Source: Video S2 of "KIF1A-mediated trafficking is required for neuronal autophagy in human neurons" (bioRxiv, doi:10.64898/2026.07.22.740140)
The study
The authors use human iPSC-derived (KOLF2.1J, NGN2-induced) cortical-like glutamatergic neurons, gene-edited in the kinesin-3 motor KIF1A, to test what this motor does in autophagy and in the transport of organelles such as lysosomes.

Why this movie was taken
It is one of a set comparing wild-type and KIF1A-null neurons in two parts of the proximal axon. This one is a live C92* null neuron (homozygous early stop codon in KIF1A) at day 21, transfected with mNeon-LAMP1, a fluorescent marker of lysosomes (LAMP1-positive organelles). The field is the region the authors define as the axon initial segment (AIS), 10-60 µm from the soma. Single greyscale panel, spinning disk confocal, 100x objective. Stated recording: 5 frames per second for 5 min, played at 30 fps; the file holds only about 450 distinct frames, so its real span is uncertain. No clock, scale bar, direction arrow or structure labels are visible in the two frames checked.

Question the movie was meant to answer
How are LAMP1-positive organelles distributed, and how do they move, in this region when KIF1A is absent?

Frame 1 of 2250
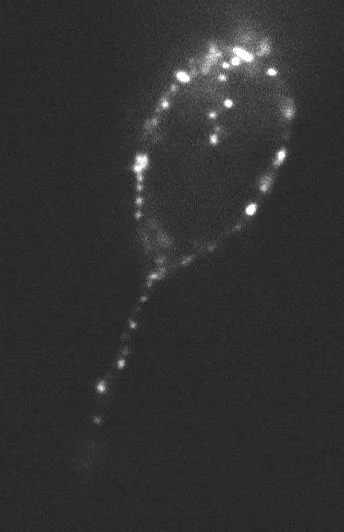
This human cortical-like neuron is moving its degradative organelles through the start of a neurite where cargo leaving the soma and cargo returning from the distal axon share one microtubule track. mNeon-LAMP1 marks late endosomes and lysosomes, though LAMP1 also sits on less mature carriers, so a spot is not proof of a degradative lysosome. In axons generally, microtubules point plus-end out: kinesins, including kinesin-1 and kinesin-3 family members such as KIF1A, drive cargo outward, and dynein brings it back. The initial segment, with its ankyrin-G scaffold and bundled microtubules, also filters what enters. This neuron lacks KIF1A, so the movie asks whether LAMP1 organelles still enter, move or stall here.

At the start, LAMP1 organelles are plentiful in this region, so losing KIF1A has not emptied it. They line a loop that is probably the soma's thin cytoplasm around a large dark nucleus, and this loop tapers into one neurite, where they become smaller and sparser. The neurite is probably the axon, because the field was chosen as the initial segment, so outward should lead away from the loop. Several larger, brighter bodies, probably clusters or enlarged organelles, sit along the rim, and the densest group lies opposite the neurite within a haze of out-of-focus signal. One frame cannot separate paused organelles from moving ones.

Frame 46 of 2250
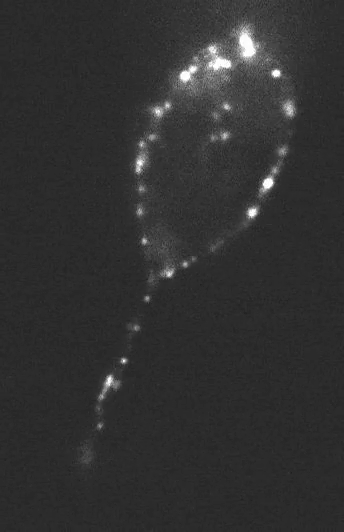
A LAMP1 organelle has probably just entered the neurite and run outward, although KIF1A is absent. A bright organelle appears on the soma's base partway through this interval, reaches the exit, stretches as it passes into the neurite, and then seems to pass the organelles parked there, one after another, until the distal group swells. Its successive positions advance quickly and evenly over about 20 frames, as expected for a carrier pulled by a remaining kinesin, though organelles of similar brightness could be confused as it passes them.

Most other LAMP1 organelles stay near one spot. The large bodies on both sides of the soma barely move, as expected if they are tethered or held between opposing motors. In the neurite, one bright organelle holds still until the late arrival, then gives way to a stretched group of several; meeting or crowding cannot be told from fusion.

The inner spots mostly dim in place, probably a focus shift rather than transport.

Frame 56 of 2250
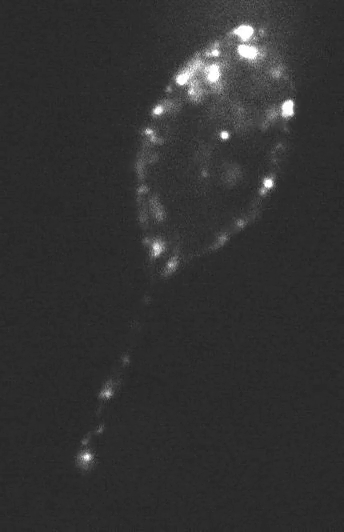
Most LAMP1 organelles probably hold their places while the focal plane shifts through the cell, so this interval gives little evidence of transport. Organelles along the proximal neurite fade in place together. Meanwhile, a haze at the neurite's far end sharpens into a bright organelle where it already lay, as expected if the neurite slopes through the optical section. This change spans only a few distinct images, and the pattern then stays nearly constant. Motors would not reposition so many organelles at once.

The new plane strengthens the case that the loop is a soma: diffuse LAMP1 signal and blurred clusters now fill its inner margin around a dark region, probably the nucleus. The neurite is then probably the axon, with outward leading away from the soma, though it could be a dendrite. Its stretched group compacts early, perhaps through short-range motor movement, but the focus change leaves that uncertain. Stalling caused by KIF1A loss cannot be inferred from so brief an interval.

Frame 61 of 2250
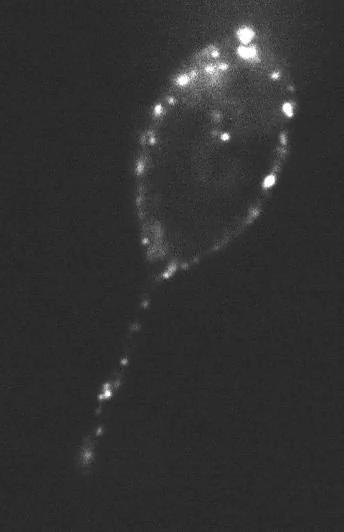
LAMP1 organelles appear to have stayed largely in place while the focal plane swung back through the cell. Organelles along the near part of the neurite sharpen together where they had faded, while the bright one at its far end blurs. This opposite change supports a neurite that slopes through the section. The whole change takes only about five frames, too brief for motors to reposition so many organelles at once.

Around the soma, the inner haze largely clears and organelles line up along the rim of a dark interior, as expected if they occupy a thin shell of cytoplasm around a large nucleus. The largest bodies and one interior spot persist in both planes. In the neurite, the compact group resolves again into several touching organelles, so its earlier compaction was probably mostly blur, and organelles vanishing near the soma's exit may also have been leaving focus. Neither transport nor stalling due to KIF1A loss can be judged here.

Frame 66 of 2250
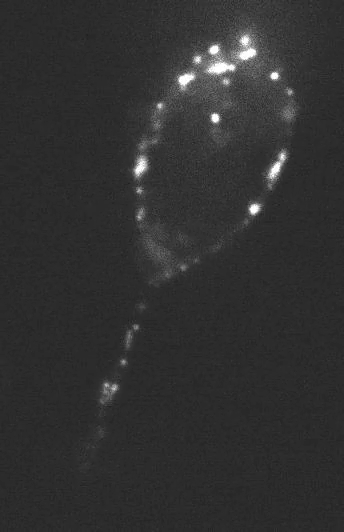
Most LAMP1 organelles probably again hold their places while the section moves to another depth. The pattern changes in one step and then stays the same. The bright organelle inside the soma gives way to one that was already a faint blur nearby, leaving haze at the old site, so two organelles at different depths probably traded focus. Along the rim, one large body blurs in place while other organelles sharpen where they were dim. They therefore fill the cytoplasmic shell through its depth, and the large bodies I said persist across planes do not all do so here.

Some shifts are real candidates for transport. One rim body is replaced by a longer one slightly farther from the axon exit, and a short streak appears between two nearly fixed organelles in the neurite. Either could be microtubule-driven movement, but an unseen arrival from another plane or a time gap would look the same. The grouped neurite organelles stay put, showing no net flow in this KIF1A-null cell.

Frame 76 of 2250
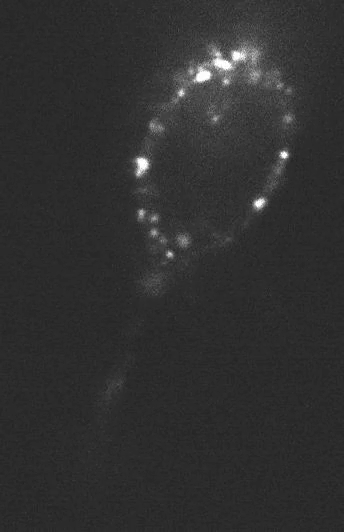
The LAMP1 organelles still look mostly stationary, while focus now travels steadily through the cell over about three distinct images instead of jumping once. Organelles in the neurite fade together into haze at fixed sites, as small ones in the soma sharpen in a row beside the neurite's exit. The soma's tapering base therefore holds organelles at a depth the neurite does not share, but nothing shows whether they are queued to enter it, returning from it or simply resident.

One rim organelle is a better candidate for real movement: it shifts about half its width toward the exit, then back and slightly past its start, while neighbours hold still. Opposing dynein and remaining kinesins could cause this, though overlapping organelles at different depths could mimic it. The longer rim body I proposed as transport breaks into a row of spots and then haze, so it was probably several aligned organelles. With the neurite out of focus, the effect of KIF1A loss cannot be judged here.

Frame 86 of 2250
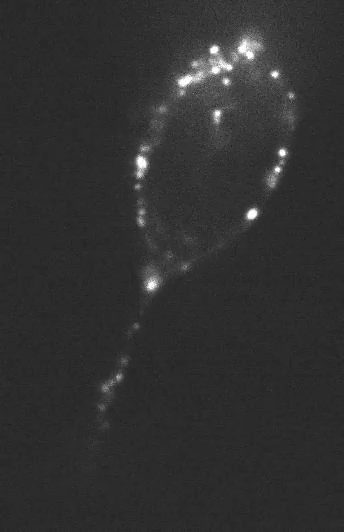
The LAMP1 organelles again probably keep their places as focus returns to the neurite's depth, with one likely exception at the soma's exit. A dim haze there sharpens into a large, bright body, while organelles along the neurite resolve as a chain where blur had lain and the small row beside the exit fades. When the neurite was last sharp, the exit held only small organelles, so the large body probably reached this spot while focus was elsewhere. The hazy soma base nearby darkens as it appears, and may be where it came from, although a small mismatch in depth could also hide and reveal it. KIF1A loss leaves LAMP1 organelles present in the proximal neurite, and now a large one at its mouth, but this does not show whether it is entering.

One bright rim body moves progressively toward the exit by about its own length, staying sharp while a nearby organelle barely shifts. Dynein or remaining kinesins could be pulling it. However, if this is the rim organelle I favoured as moving, its reversal coincides with the focus reversal, so a tilted cluster sectioned at successive depths is a serious alternative and that case is weaker.

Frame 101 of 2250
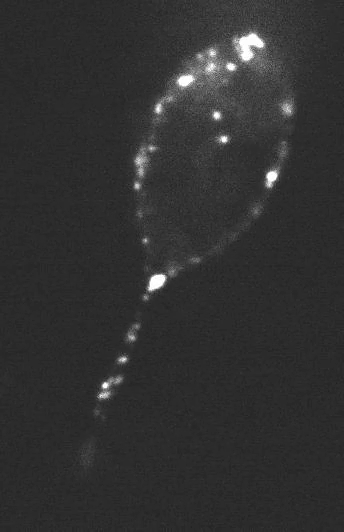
The LAMP1 organelles mostly stay put as the section settles at a new depth, which now lets local motion be judged better. After an early focus jump, the body at the soma's exit and the cluster at the far pole become intensely bright where their haze already lay, so both are large accumulations that had been out of focus. The neurite organelles also keep nearly the same sites. Only their group rearranges slightly, with no net outward or inward flow.

Inside the soma, a second organelle sharpens from haze beside the first. With both now visible together, they are indeed two separate organelles, probably in cytoplasm over or under the nucleus.

The best transport candidate is a sharp organelle near the far pole that persists and then vanishes between the last images while its neighbours barely change. Remaining kinesins or dynein may have moved it, but its destination is unseen. The rim body I followed toward the exit now blurs near its place, which favours a tilted cluster over transport.

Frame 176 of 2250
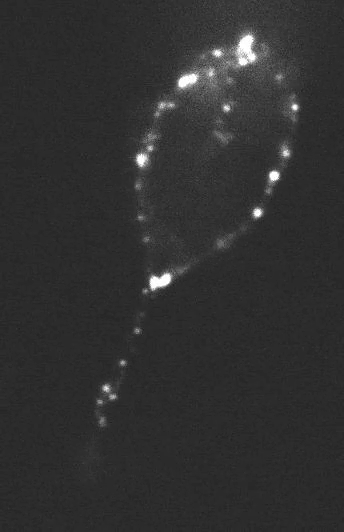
A LAMP1 organelle probably runs inward along the neurite to the soma, while most others keep their places. Early on, one leaves the neighbourhood of the distal group, passes a parked organelle, brightens just outside the exit and reaches the cluster there within about 25 frames, as expected for dynein-driven return. The parked organelle keeps its site afterwards, although it and the runner overlap in passing. The body at the exit then resolves into two touching lobes, so it is probably a cluster rather than one enlarged organelle. Its outer lobe, extended toward the neurite as the runner arrives, swings back in line with the rim without entering, as expected if the cluster is tethered or pulled by opposing motors.

Within the soma, a sharp organelle near the far pole first holds still, then moves steadily into the cluster there and stays beside it, away from the axon exit. Dynein or a remaining kinesin probably pulled it; contact does not show fusion.

In the neurite, the distal group spreads into distinct organelles. Several rim organelles sharpen where haze lay, so focus still drifts, and this interval cannot separate impaired entry from ordinary pausing.

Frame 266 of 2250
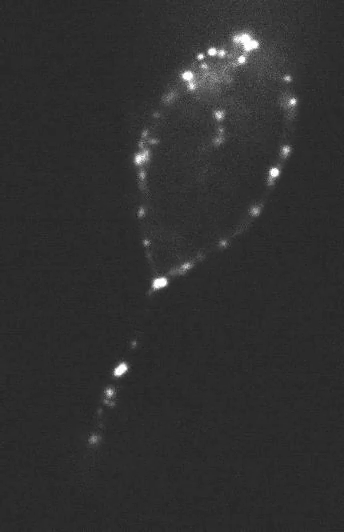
A kinesin other than KIF1A is probably now carrying a large LAMP1 organelle out of the soma. The two lobes at the exit first press into one compact body, then separate: one stays as a smaller body, while the other enters the neurite and moves outward at a nearly steady pace, over about 35 frames, to near the distal group. It stays bright and compact and does not reverse at the times shown, as expected for motor-driven transport and unlike a focus change. It appears to pass small organelles that hold their sites. So the exit cluster was a temporary stop, at least for this member.

If this neurite is the axon, entry and outward runs do not strictly require KIF1A, and kinesin-1 or another kinesin-3 could supply the force; in a dendrite with mixed microtubules, dynein could too. Two outward runs, counting the small one seen earlier, cannot show whether entry is rarer than in wild type.

In the soma, the far-pole cluster rearranges locally, while most rim organelles stay near their sites.

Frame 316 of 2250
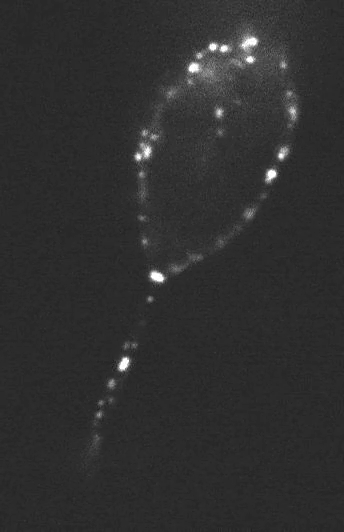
The large LAMP1 organelle that entered the neurite has ended its outward run. It advances slightly further at first, slips back by about half its length, and then holds near one site. A small organelle beside it barely moves, so the slip is probably real rather than a shift of the whole neurite. Opposing dynein, loss of active kinesin or an obstruction could each stop it; in other neurons, actin and myosin in the initial segment can halt vesicles. Nothing shows that missing KIF1A caused the pause.

Smaller organelles come and go around it. One appears just outside the soma's exit midway through and lingers there, while the distal group spreads into a chain. They may be carriers entering or returning, but their tracks cannot be joined.

In the soma, most rim organelles stay put. One interior organelle shifts progressively toward the exit as it fades, probably moving out of focus over or under the nucleus, and the far-pole cluster keeps rearranging.

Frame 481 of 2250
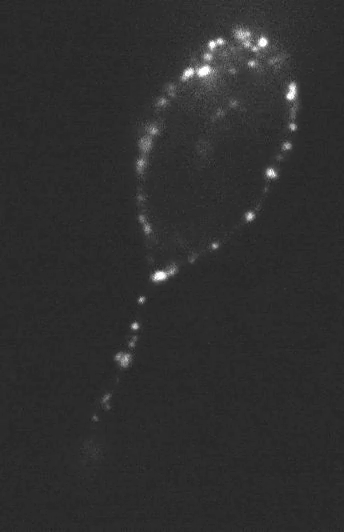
Small LAMP1 carriers now pass the stalled large body in both directions without KIF1A. Partway through the interval, several elongated carriers stretch from the body's site toward the soma and resolve into organelles strung along to the exit, a net inward movement that dynein probably drives. Their identities mix as they pass the body, and some may have come from it. Soon afterwards a small organelle leaves the exit, moves outward and parks before reaching the stalled body, as expected if a remaining kinesin pulled it in.

The large body makes no outward progress and creeps slightly inward, changing from one compact bright body to a dimmer one and finally a lobed group. It may therefore have been a tight cluster that loosened and shed members, although defocus could contribute. So the track is not blocked: smaller cargo moves past a large body that does not.

In the soma, the exit cluster stays put while changing shape, as expected under tethering or opposing motors. One rim organelle steps about its own width toward the exit, then stops, while a bright neighbour holds still. A second far-pole body sharpens from haze, probably from another depth.

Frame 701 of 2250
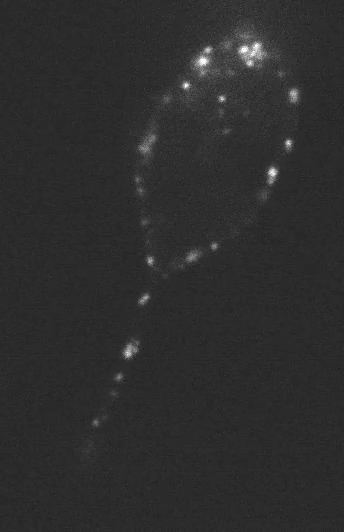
The LAMP1 cluster held at the soma's exit finally breaks up, with its parts moving in opposite directions. After staying in place through most of this interval, its main body runs back along the soma's base by about two of its lengths within some 20 frames and stops there. As it pulls away, a small organelle appears at the exit, steps into the neurite and reaches the nearest parked organelle. Dynein probably drew the main body back while a remaining kinesin took the small one outward, so one cluster can hold cargo with different motor balances, although the small organelle may only have lain beside it. Entry therefore still occurs without KIF1A, but here the larger load retreats.

In the neurite, the stalled group draws together and creeps less than its own length toward the soma while a bright rim body holds still, which fits weakly unbalanced opposing motors.

Smaller rim organelles draw close to that fixed rim body, which lengthens as though they dock there; fusion is unproven. At the far pole, clusters loosen into strings and then regroup. The organelles remain mobile, but mostly over short distances.

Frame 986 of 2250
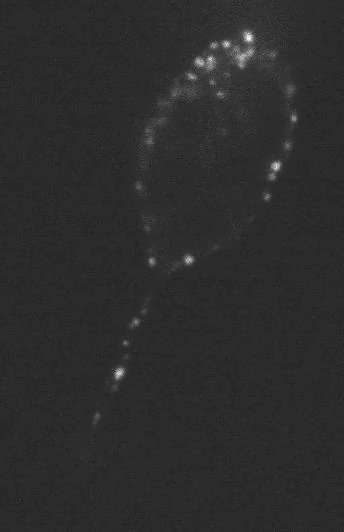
A large LAMP1 body in the neurite resumes outward travel, so its long stall was a pause rather than permanent arrest. The stalled group stays compact and creeps slightly toward the soma. It then drifts slowly back outward and, late in the interval, advances by about two of its lengths, leaving only a dim organelle at its old site. A small organelle closer to the soma barely moves, which argues against a shift of the whole neurite. A remaining kinesin probably regained the advantage over dynein or tethering. If the neurite is the axon, slow, interrupted outward transport is possible here without KIF1A.

A brief focus excursion blurs the neurite, but its main organelles return near their sites, so that disappearance was not transport.

On the rim, the lengthened body separates into two touching organelles, making docking without fusion more likely than fusion. The far-pole cluster spreads partly into a row along the rim, probably through short motor-driven steps, although some spots may have entered focus.

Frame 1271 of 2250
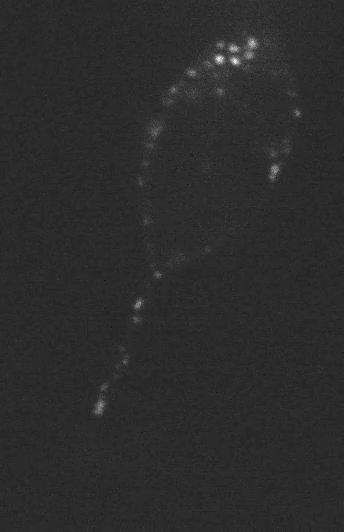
The large LAMP1 body in the neurite ends its second outward run and stalls again, while a smaller organelle travels to the soma and back without KIF1A. The large body advances early to beside a small distal organelle, then shifts back and forth by roughly its own length, as expected when remaining kinesins and dynein oppose each other or a tether holds it.

Later, a bright small organelle leaves the large body's neighbourhood and runs inward to the neurite's mouth in about 20 frames, several parked organelles staying in place as it passes. It waits there, darts up the nearby rim, and probably returns to sit beside the exit. At the end the exit organelle enters the neurite again, joining one already there. Dynein probably brought it in and a remaining kinesin took it out, so direction switches at this boundary rather than being fixed, if the same organelle was followed. The large body also begins to edge outward.

The bright body on the soma's base vanishes early, by an unseen route. Another bright rim body moves steadily into the far-pole cluster, away from the neurite, while the touching pair on the opposite rim stays anchored, making slow drift of the whole soma an unlikely cause.

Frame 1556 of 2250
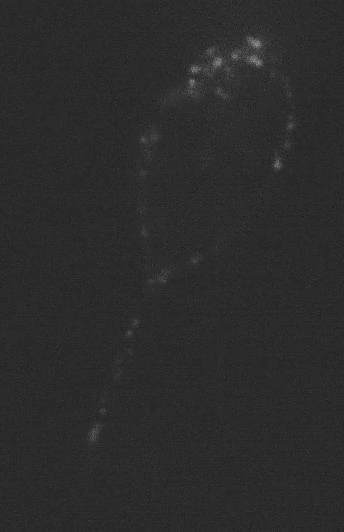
The large LAMP1 body in the neurite makes a third outward move without KIF1A, while smaller organelles run past in both directions. Early on, it advances visibly beyond its old site and blurs as it goes, as expected where the neurite slopes out of the section. A haze lingers there and sharpens late into a compact, bright body, probably the same one paused, although another organelle could have entered focus.

The small organelle that had just entered the neurite continues outward, much faster than the large body, and reaches the distal group within about 30 frames. Around the middle of the interval, another emerges from the hazy body's site and runs inward to the exit just as quickly; later a dimmer one leaves the exit and moves outward until lost among distal organelles. Remaining kinesins and dynein therefore both move cargo here, and a large body does not block the track.

On the rim, the touching pair I called anchored comes apart. Its leading member vanishes midway, and the organelle behind creeps toward the exit, with another trailing it. Weakly unbalanced motors could move them, but slight cell drift could contribute. The far-pole cluster spreads into two groups as nearby rim organelles thin out, so some may have joined it.

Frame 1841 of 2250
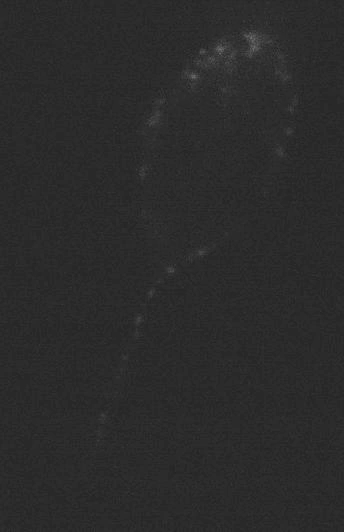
The large LAMP1 body in the neurite reverses and runs all the way back to the soma, as expected if dynein overcomes the remaining kinesins. It edges slightly inward, gathers speed, and passes the parked organelles one after another, staying compact and bright, until it reaches the exit about 100 frames later. There it lies briefly beside an organelle already present, so the two bright spots are not products of a split. It then moves a short way into the soma, up the rim opposite the base organelles, and fades. Its outward advance without KIF1A was therefore not sustained, and the whole distance gained was lost in one continuous inward run. The organelles it passed barely shift, which rules out movement of the neurite.

A chain of small organelles finally spans the exit, so this boundary remains populated, although its net direction is unclear.

The rim organelle I described as creeping toward the exit now mostly holds its place. Farther along that rim, another probably moves toward the far-pole cluster. That cluster turns hazy as signal dims across the cell, so bleaching or defocus is likelier than dispersal.

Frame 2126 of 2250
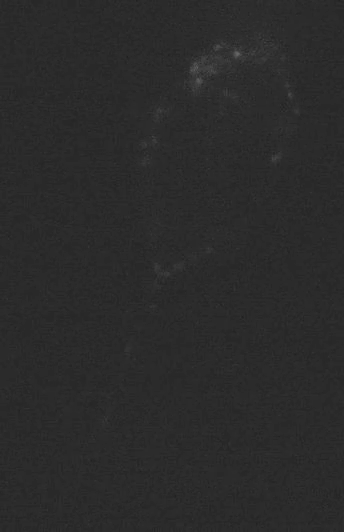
LAMP1 organelles in the proximal neurite show no further long run, and what remains near the soma mostly holds its place without KIF1A. A bright organelle on the soma's base, inward of the exit, creeps about its own length farther from the neurite, sharpens, then holds there as it dims. Dynein pulling slightly harder than the remaining kinesins could do this. It was already on the base when the large body came back along the other rim, so it is not that body.

Just outside, small organelles linger at the bend of the exit, as expected for tethered or balanced cargo. Farther out they thin to faint spots. The soma signal has been falling smoothly and is now only a small fraction of its starting value while sharp organelles remain, so bleaching explains this thinning better than departure.

On the rim opposite the far-pole group, one organelle stays put for most of the interval, then shifts about its own width toward the exit. At the far pole, bright signal becomes concentrated on one side while the other turns hazy; local transport and focus change may both contribute.

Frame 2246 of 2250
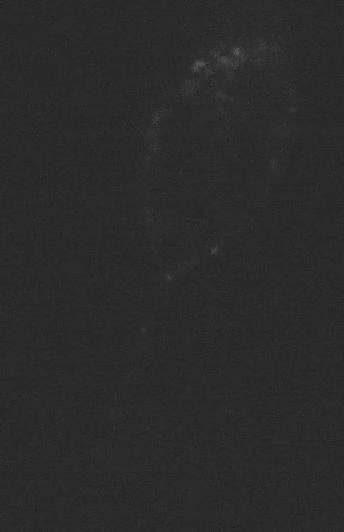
In its last moments, this neuron is still sending LAMP1 organelles into the neurite without KIF1A. At the exit bend, small organelles give way to one compact spot, which midway slides outward a short way and is then lost in the dim neurite. Another spot brightens at the bend, and near the end a faint organelle leaves it and moves outward in even steps until the movie stops. A remaining kinesin probably drives both, although such weak signals could hide a replacement. Farther out, a faint organelle creeps slightly toward the soma for most of the interval, then fades, so the earlier thinning had not emptied the neurite.

The organelle on the soma's base holds its site and brightens at the end, so its earlier dimming was not departure. On the rim, most organelles keep near their places. One far-pole body blurs in place while neighbours spread along the rim, mixing probable local transport with defocus.

Across the movie, LAMP1 organelles persist here and many stay parked, while a minority run in both directions without KIF1A. This single cell cannot show whether entry or outward transport is reduced.

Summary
LAMP1 organelles, which include lysosomes and less mature carriers, lie in the thin cytoplasm of the soma around a large nucleus and along one neurite, probably the axon. In neurons generally, kinesins carry such cargo outward and dynein carries it back. Real timing is uncertain (the 2,250 frames do not match 5 min at 5 per second), so I give frame numbers.

Most organelles stay parked or shift locally, and the largest changes in frames 45-100 are focus sweeps. Against this, a minority make runs. Outward: a small organelle at 25-45, a large body from the exit cluster at 229-269, small ones at 433-449 and 693-709, the large body again at 965-1050 and 1265-1305, small ones at 1269-1301 and 1521-1545, and a faint one at 2237-2249. Inward: small carriers at 105-128, 373-409, 1181-1201 and 1381-1405, and the large body, which returns to the soma in one run at 1589-1690. The exit cluster breaks up at 681-701, most of it going back into the soma. Soma signal falls smoothly to about 4% of its starting value, so bleaching probably explains most of the late thinning.

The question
The movie answers this partly. Without KIF1A, LAMP1 organelles are concentrated in the soma, especially at the pole opposite the exit, with a sparser, mostly stationary set along the proximal neurite. Transport is not abolished: organelles enter, leave, pause and reverse, so another kinesin probably supplies outward force. The wild-type neuron filmed in the same region looks different: fast organelles cross its axon often in both directions, and the pattern along it changes much sooner. That fits reduced motility or more stalling without KIF1A, but it is one neuron each, with different contrast and uncertain timing, so neither an entry rate nor a directional bias is measured. In rat hippocampal neurons, KIF1A has been reported to be required for the axonal and dendritic localization of lysosomal vesicles (PMC13734103).

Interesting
First, the soma's exit behaves like a place where direction is decided. A cluster there releases one large body outward (229), later sends most of itself back while a small organelle goes out (681-701), and a returning organelle probably turns round and re-enters (1201-1273). The movements are clear; a gate or tether is speculative. In other neurons, recruiting myosin-V can stall kinesin-driven cargo at the initial segment (PMC5581344). Imaging with an ankyrin-G marker, with and without actin or myosin disruption, could test it.

Second, a dense cluster persists opposite the exit and receives organelles (frames 141, 1105). Dynein may gather them near a centrosome or Golgi. The wild-type neuron has a similar accumulation opposite its axon, so KIF1A loss need not cause it. Centrosome and Golgi markers and acute dynein inhibition would help.

Third, small organelles run about twice as fast as the large body's quickest runs and pass it while it is stalled (373-409, 1269-1301). The large body may be several organelles whose motors oppose each other, or may meet more drag or tethering. The speed difference is fairly clear, the reason open. Sparse photoconverted LAMP1 could track members, and kinesin-1 or KIF1B depletion could identify the outward motor.

